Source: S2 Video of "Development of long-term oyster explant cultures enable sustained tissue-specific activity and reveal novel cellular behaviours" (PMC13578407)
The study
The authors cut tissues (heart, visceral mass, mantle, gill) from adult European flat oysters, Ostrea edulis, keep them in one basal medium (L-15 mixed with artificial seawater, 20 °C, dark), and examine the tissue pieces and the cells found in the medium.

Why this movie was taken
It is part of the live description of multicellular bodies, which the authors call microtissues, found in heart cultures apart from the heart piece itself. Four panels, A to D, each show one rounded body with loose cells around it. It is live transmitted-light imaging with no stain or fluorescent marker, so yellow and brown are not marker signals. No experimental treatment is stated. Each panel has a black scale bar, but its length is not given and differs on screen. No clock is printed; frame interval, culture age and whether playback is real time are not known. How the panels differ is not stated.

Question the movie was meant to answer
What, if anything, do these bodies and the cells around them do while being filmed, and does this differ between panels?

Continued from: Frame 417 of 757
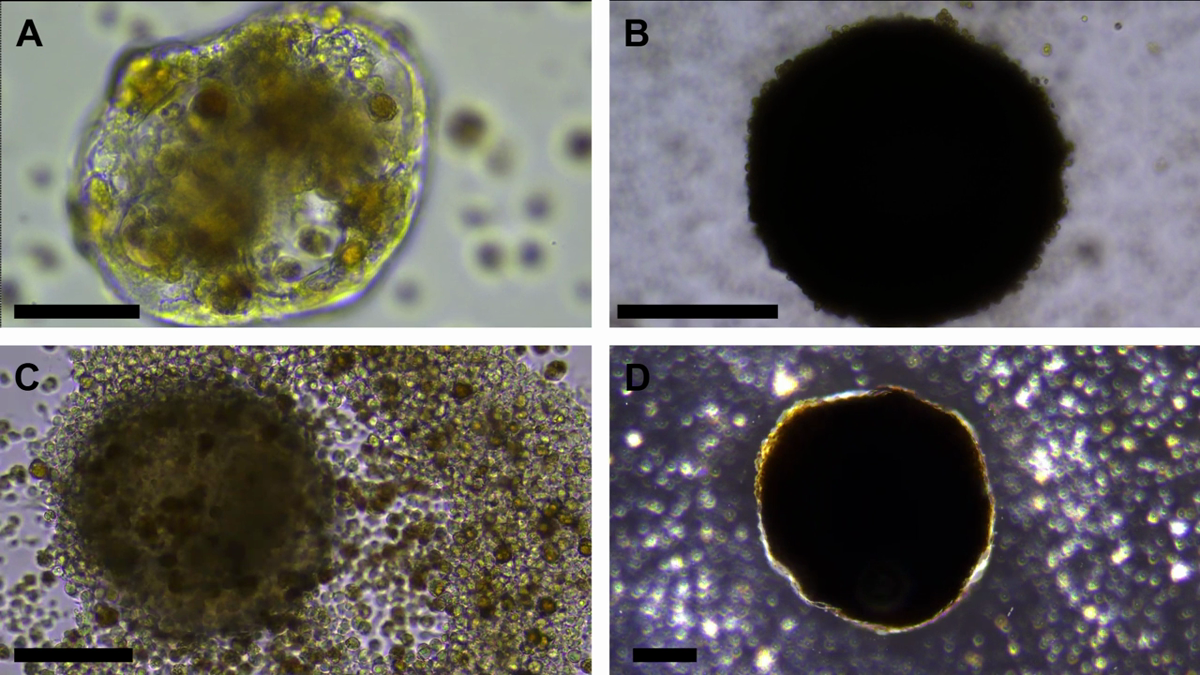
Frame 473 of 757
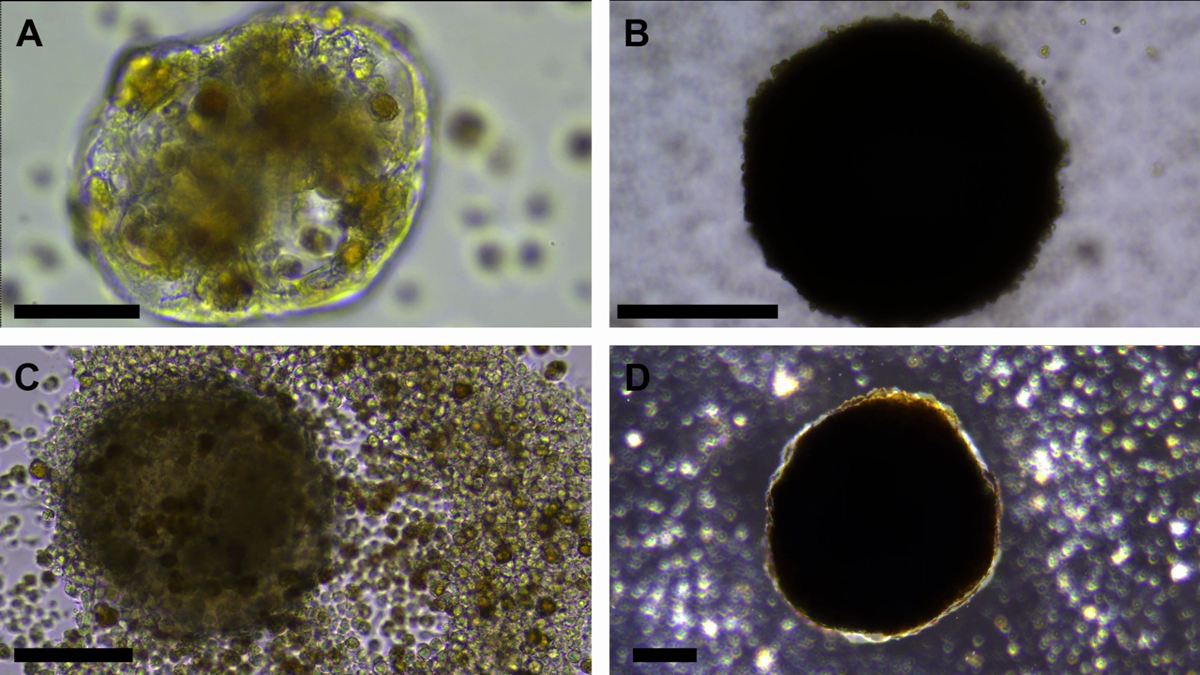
The body in B relaxes after its third twitch, sliding back toward rest in steps early in the interval and leaving its edge studs in their places. It does not rotate, and no lasting shift remains, so whatever pulled it was elastic and temporary, as a heartbeat-like tug would be.

The body in D keeps spinning clockwise, by another 70 degrees or so, bringing it to nearly one and a half revolutions. The pigmented segment, refractile patch and notch all move through the same angle without shortening. The turn comes in four steps close to the usual size, so the drive is steady rather than stronger. Its slight sideways travel follows the same small circle about an off-centre pivot as in the first lap.

A's lower wall draws in once more, ending its third outward swing. C's body does not move, though the loose patch above it keeps edging away.

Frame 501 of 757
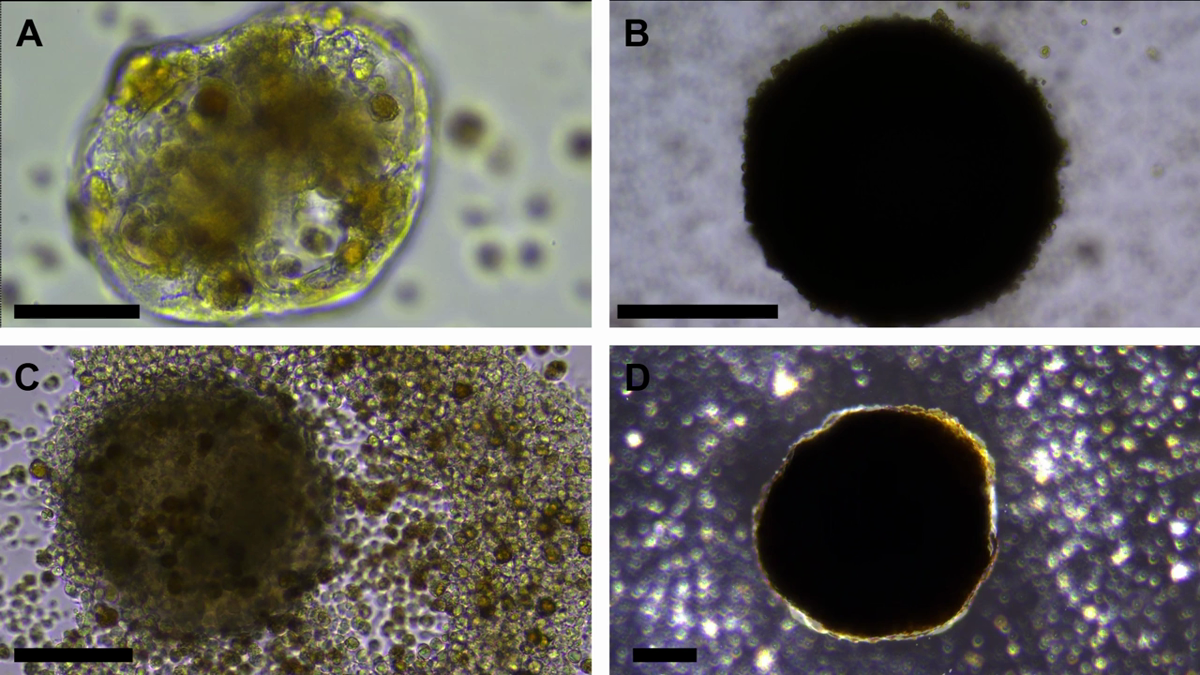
The body in D keeps spinning clockwise by nearly 30 degrees, bringing it just past one and a half revolutions, with no reversal. The pigmented segment, the refractile patch ahead of it and a small corner below that all advance together. The turn comes in two steps of about the usual size, so the drive is unchanged. The body's centre shifts past the settled cells, but along the same small circle it followed in the first lap, so it is turning about its off-centre pivot and not swimming away. Particles beside it still circle clockwise.

The body in B rests between twitches, which is expected this soon after the last, and drifts only minutely.

A's lower wall is drawn in to about its innermost position of the present cycle. The wall movement is far slower and smoother than B's jerks, so if muscle or other contractile cells cause it, they contract gradually or in turn around the wall. C shows no clear new activity.

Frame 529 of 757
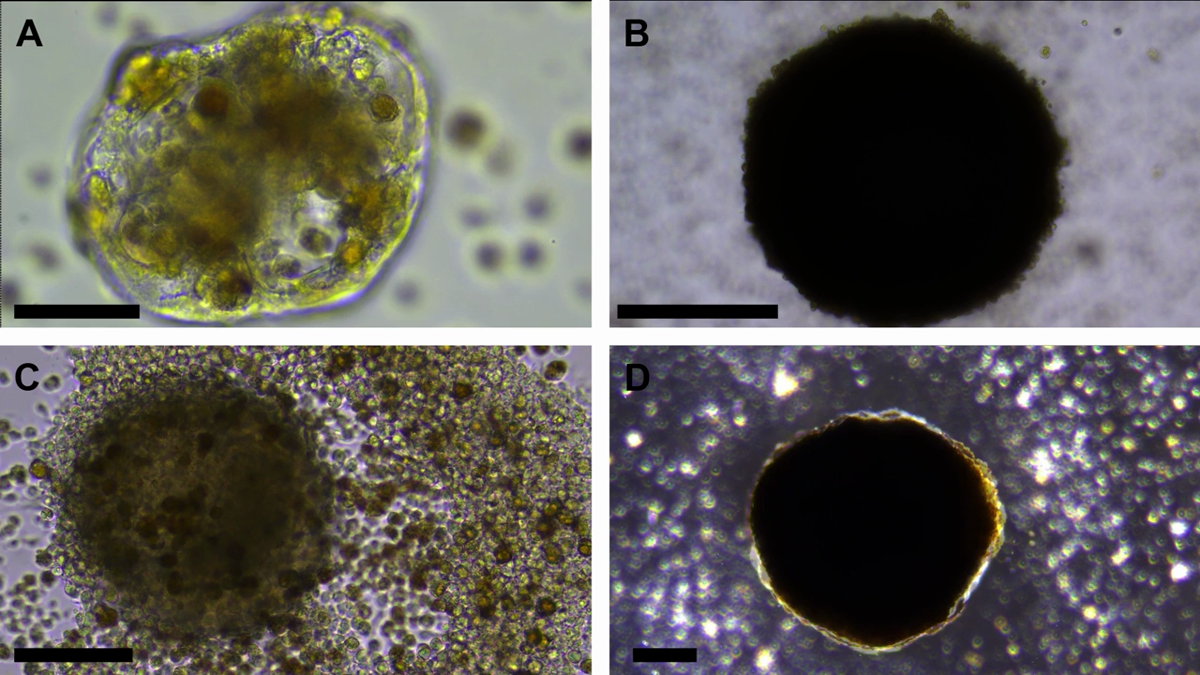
The body in D keeps turning clockwise by roughly 35 degrees, with no sign that its drive is failing or reversing. Its pigmented segment reaches the right flank, close to where it lay near frame 247, and the rim features follow in the same order, so another lap since then is almost complete. That recurrence makes a surface slowly remodelled by crawling cells an unlikely cause. The turning force persists through every orientation, and cilia remain the best candidate, still unresolved.

The body looks slightly wider because its flattened stretch has swung from the right flank to the lower right, so this is reorientation rather than swelling or muscle relaxation.

A's lower wall stops retracting and begins to move outward, starting a fourth cycle. B remains at rest, its outline edging very slightly in the direction of its earlier jerks, as it also did before each twitch. C's body stays still.

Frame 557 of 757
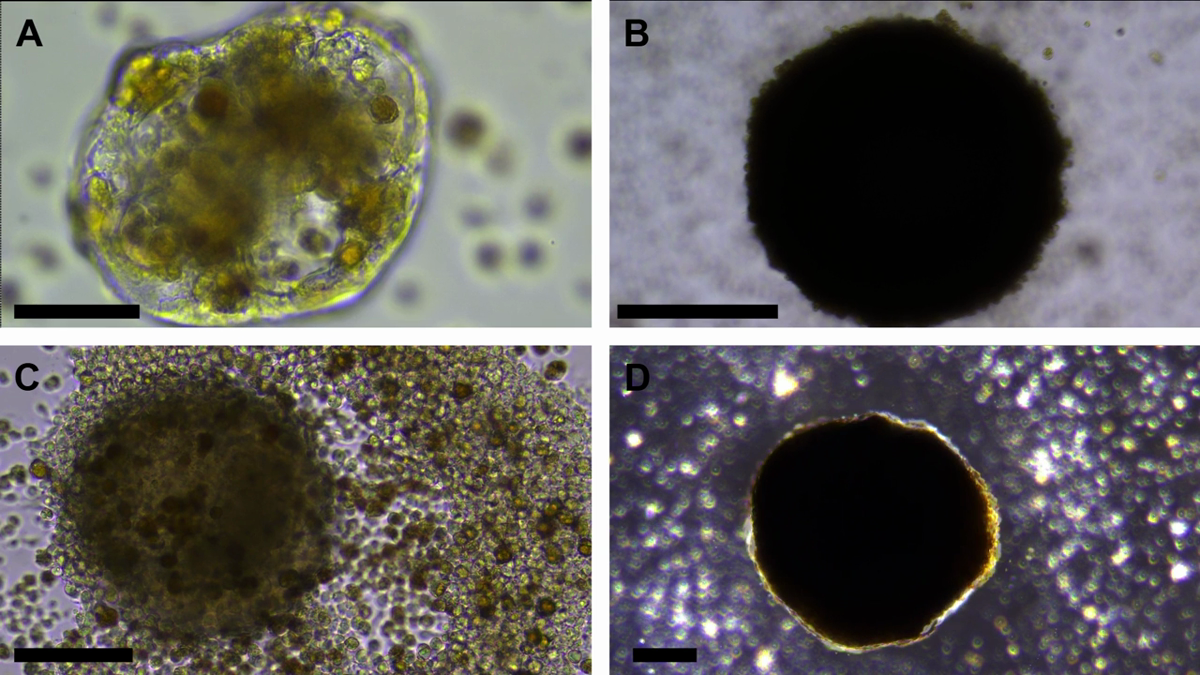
The body in B twitches a fourth time, about 140 movie frames after the third, jerking sideways by about 1% of its diameter and already starting to relax. Its outline shifts as one piece, without edge cells rotating and without measurable narrowing. The interval between twitches has stayed within about 140 to 155 frames, so this is a sustained slow beat, most likely of surviving heart muscle that pulls the body from a hidden site.

The body in D keeps turning clockwise by about 15 degrees, a single step of the usual size, so the small total does not show weakening. It now lies almost exactly as it did near frame 247, so that lap took about 310 movie frames, with unresolved cilia still the likely motor.

A's lower wall swings outward, faster than in earlier cycles, and reaches its outermost position at about the time of B's twitch. The panels are separate recordings, so this need mean nothing. C's body shows no activity.

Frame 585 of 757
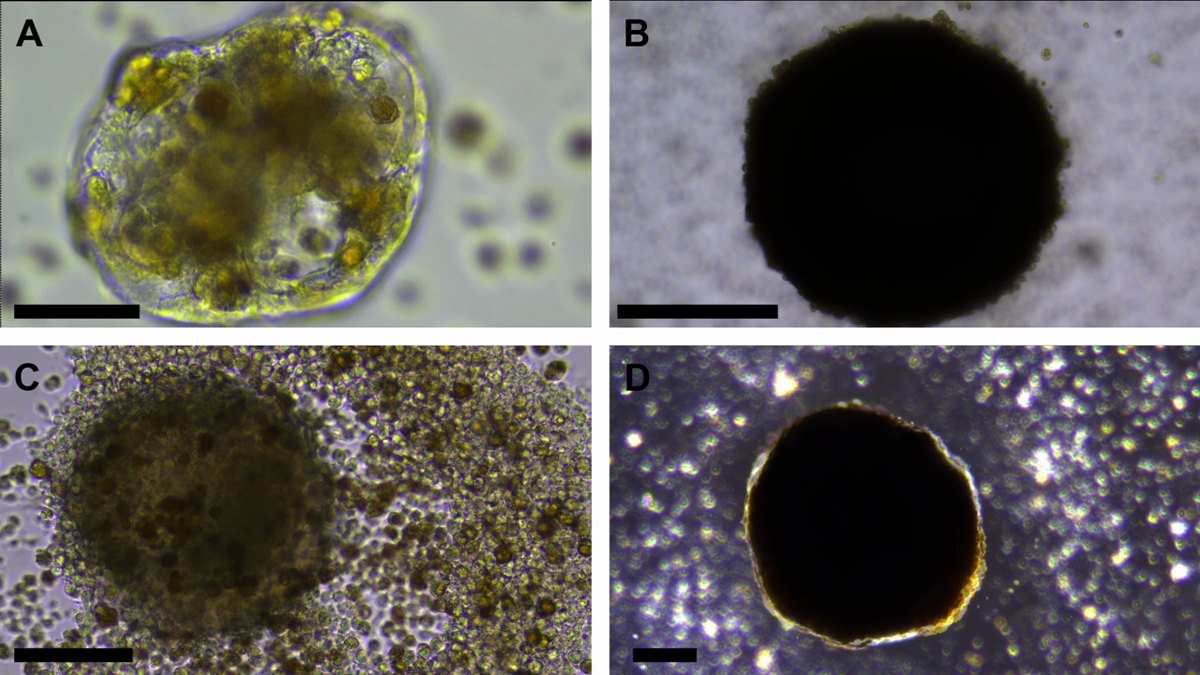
The body in B relaxes from its fourth twitch, returning most of the way to rest within this interval while the settled cells behind it hold still. The sequence of quick jerk, slower return and long rest has now repeated four times, which passive rocking of a loosely held body would not readily give.

The body in D keeps turning clockwise by roughly another 30 degrees, bringing it to about 1.8 revolutions. The pigmented segment and a shallow dent travel through the same angle without shortening of the outline. Successive laps counted from different starting orientations take a little over 310 movie frames, so the torque has been steady when averaged, as expected from many cilia sharing a beat direction, though none are resolved.

A's lower wall draws in after its fourth outward swing, again with the loose cells outside unmoved. C's body stays still while its upper patch of neighbours keeps creeping outward.

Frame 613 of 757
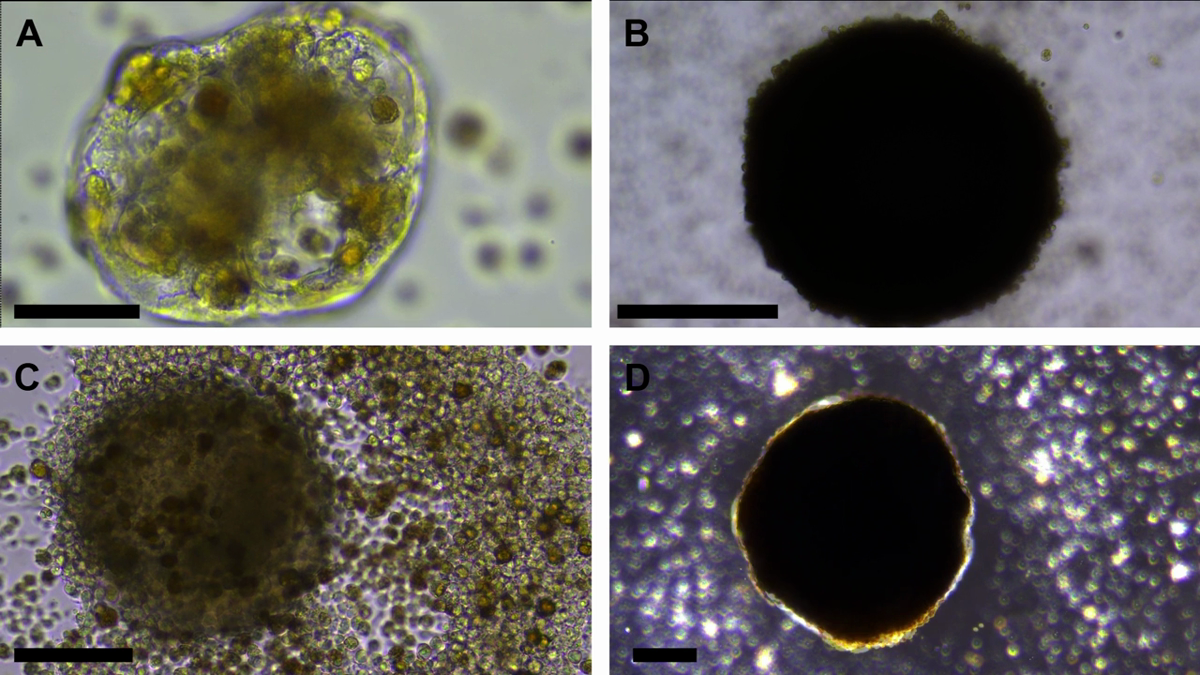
The body in D keeps turning clockwise by about 45 degrees, bringing it to roughly 1.9 revolutions, and its drive appears remarkably even so far. The pigmented segment, the dent and a refractile patch all swing through similar angles. The turn comes in three steps of about 15 degrees, whereas recent intervals gave 30 degrees in two steps or 15 in one, so their uneven totals reflect how many steps fell in each, not changes in ciliary beating. The dent and pigmented segment lie nearly as they did near frame 305, within about 10 degrees of a full lap. Its centre continues round the same small circle, as rotation about an off-centre contact with the dish would give, and suspended particles still follow it round.

The body in B settles back to rest after its fourth twitch.

A's lower wall reaches its innermost position of this cycle while the left flank bulges outward, the opposite-phase pattern seen before. C's body shows no clear activity.

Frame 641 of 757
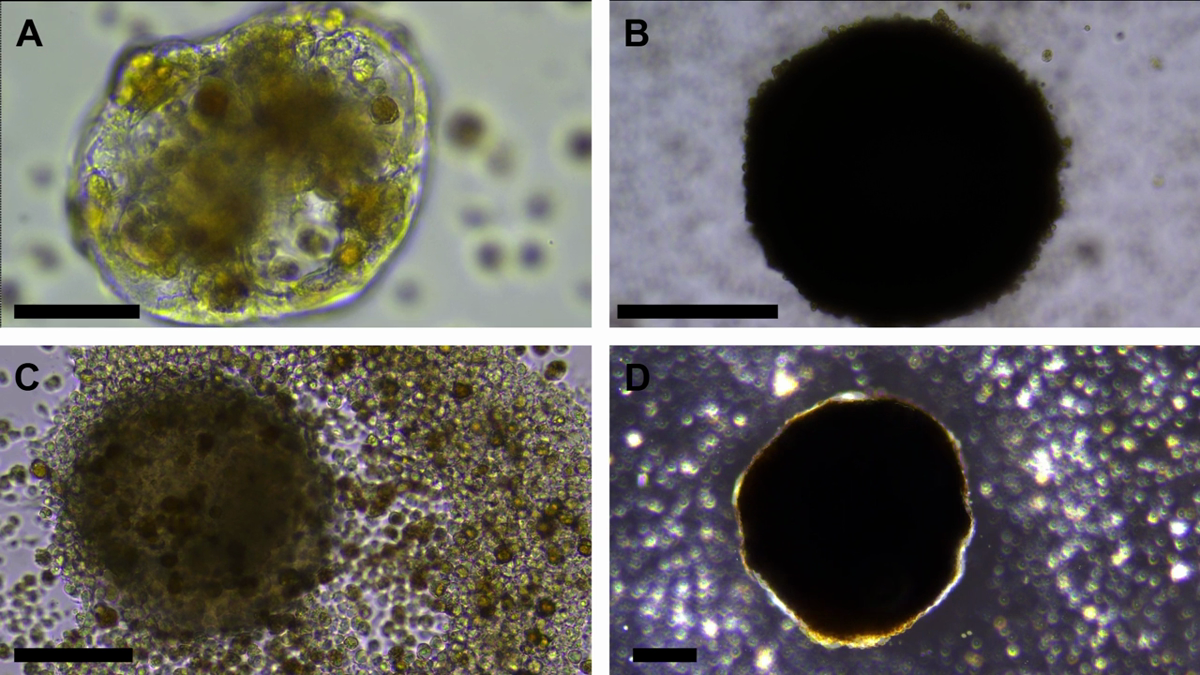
The body in D keeps turning clockwise, but by only about 12 degrees, with no reversal or recoil, so its drive persists at a little over 1.9 revolutions. The refractile patch, dent and pigmented segment keep their spacing, as in a stiff body rather than a contracting one.

The turn comes in a single step, slightly smaller than the usual 15 degrees or so. One step is too little to show that the drive is weakening, since single steps have varied before. Fine particles beside the rim also shift only at that step, so the stillness between steps belongs to the recording and not to cilia that stop and restart. Cilia remain the likely but unresolved motor.

A's lower wall starts outward again, beginning a fifth cycle, while the loose cells outside it stay put. B rests between twitches. C's body does not move.

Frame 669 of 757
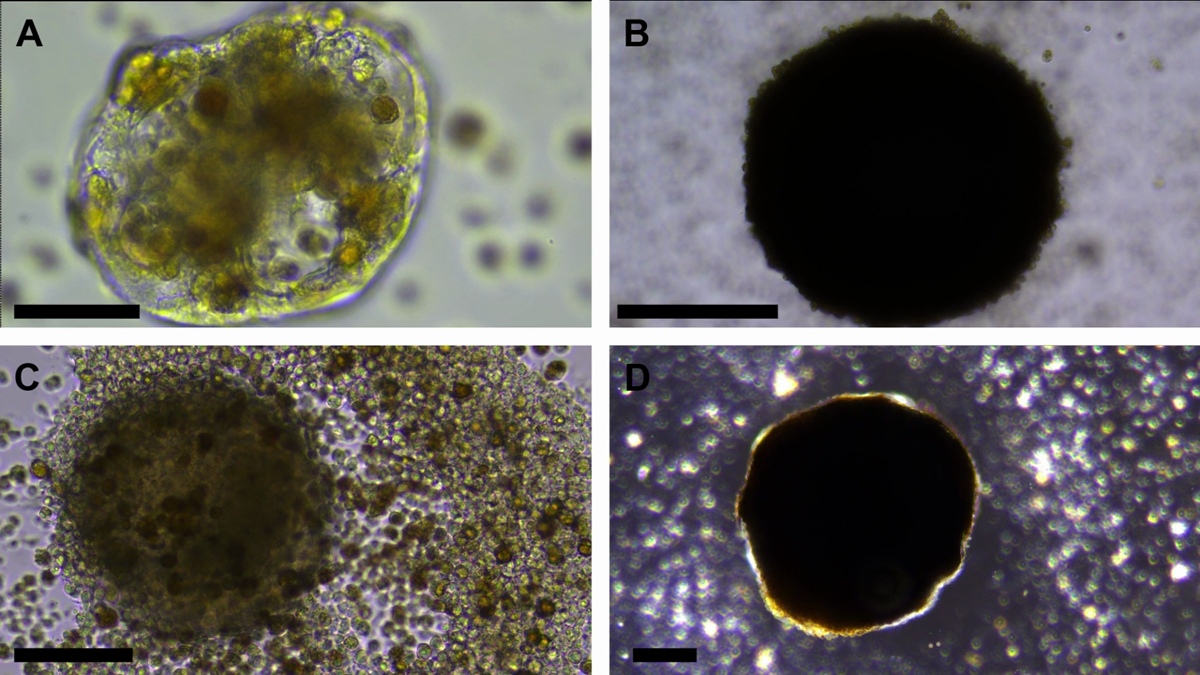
The body in D completes its second full revolution, near frame 655, turning clockwise by about 25 degrees in this interval, so its drive has lasted through two laps without reversing. It now lies nearly as it did at the very start, with dent, pigmented segment and refractile patch in their original order. It is, however, slowing: its two steps average about 12 degrees, where most earlier ones were near 15 or 16. Fewer or slower-beating cilia, or more drag where the body touches the dish, could explain this. Neither cilia nor contact can be seen, so the cause is open. Particles around it still circle clockwise.

The body's lower edge rises as its lopsided outline reorients, without evidence of shortening, and settled cells stay put.

A's lower wall continues to swing outward in its fifth cycle. B remains at rest but is due for another twitch if its rhythm holds. C's body shows no clear activity.

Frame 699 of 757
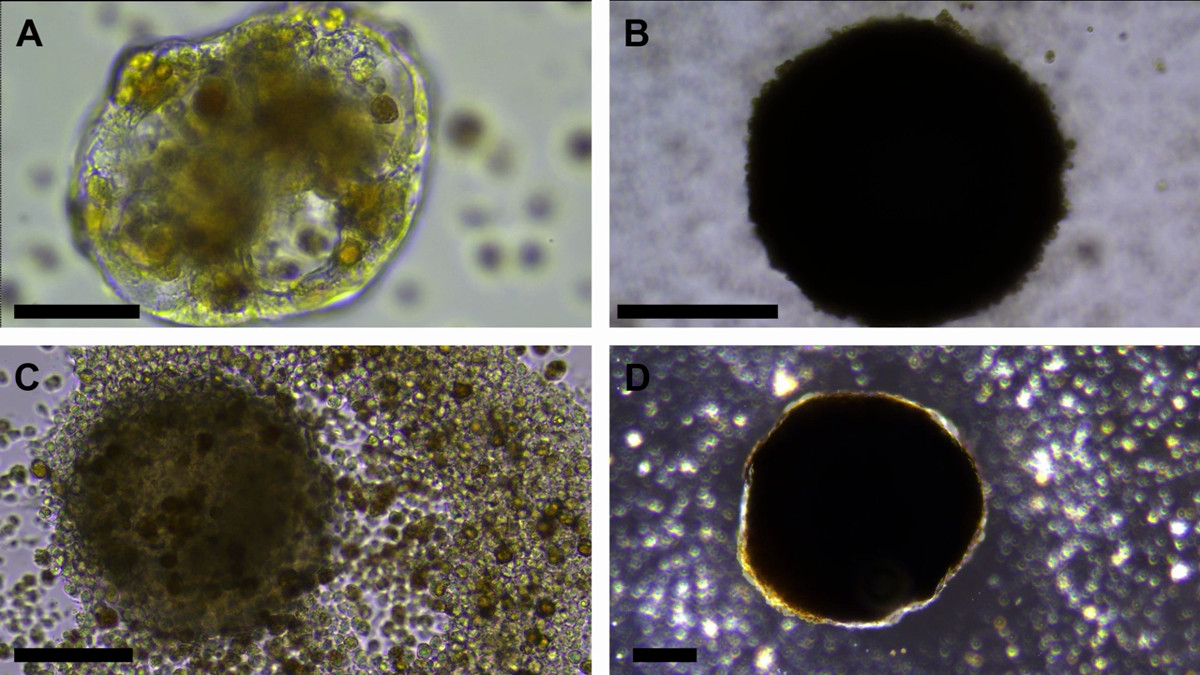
The body in B twitches a fifth time, about 140 movie frames after the fourth and again in the same direction, by about 1% of its diameter, and is still displaced at the end. Its edge cells do not rotate and the settled cells behind it do not shift, so the same hidden pull has acted once more. Such regular timing fits self-paced heart muscle better than chance disturbance.

The body in D is in its third lap, turning clockwise by about 23 degrees in two steps of about 11 and 12, still below its earlier pace. It now lies as it did near frame 361, so this lap took almost 340 movie frames instead of about 315, which confirms a modest slowing without reversal. If cilia are the motor, they keep a shared direction but together deliver less thrust, or meet more drag; neither can be seen.

A's lower wall comes to its outermost position for the fifth time. C's body stays still.

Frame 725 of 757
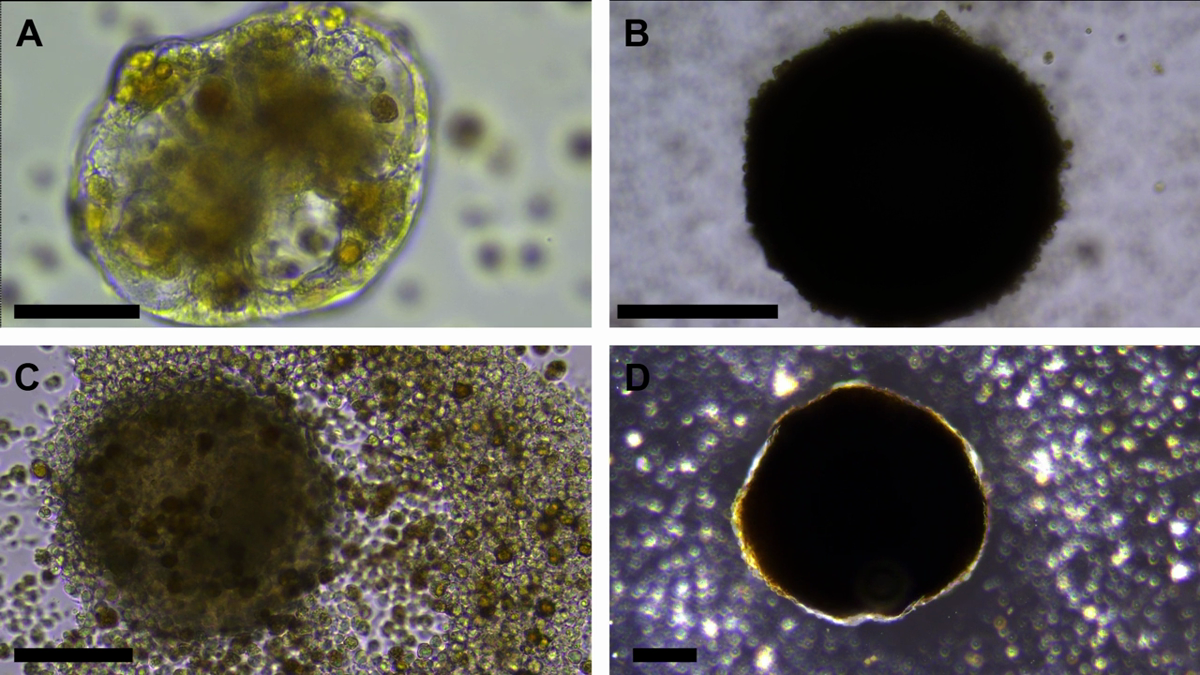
The body in B relaxes after its fifth twitch, sliding most of the way back while the settled cells behind it hold still. A quick pull, a slower return and a regular interval have now recurred five times, so this is a beat rather than passive rocking. The body is moved as a whole, so the contracting part is probably hidden beneath it or beyond the view.

The body in D keeps turning clockwise, by roughly another 20 degrees, so its drive persists into the third lap without reversing, at the reduced pace. The refractile patch, notch and pigmented segment move through similar angles, as in a stiff body. It looks wider because its lopsided outline has reoriented, not because muscle has relaxed. Fine particles circle with it while settled cells stay put, so it is still dragging water round.

A's lower wall begins to draw in from its fifth outward swing. C's body shows no clear activity.

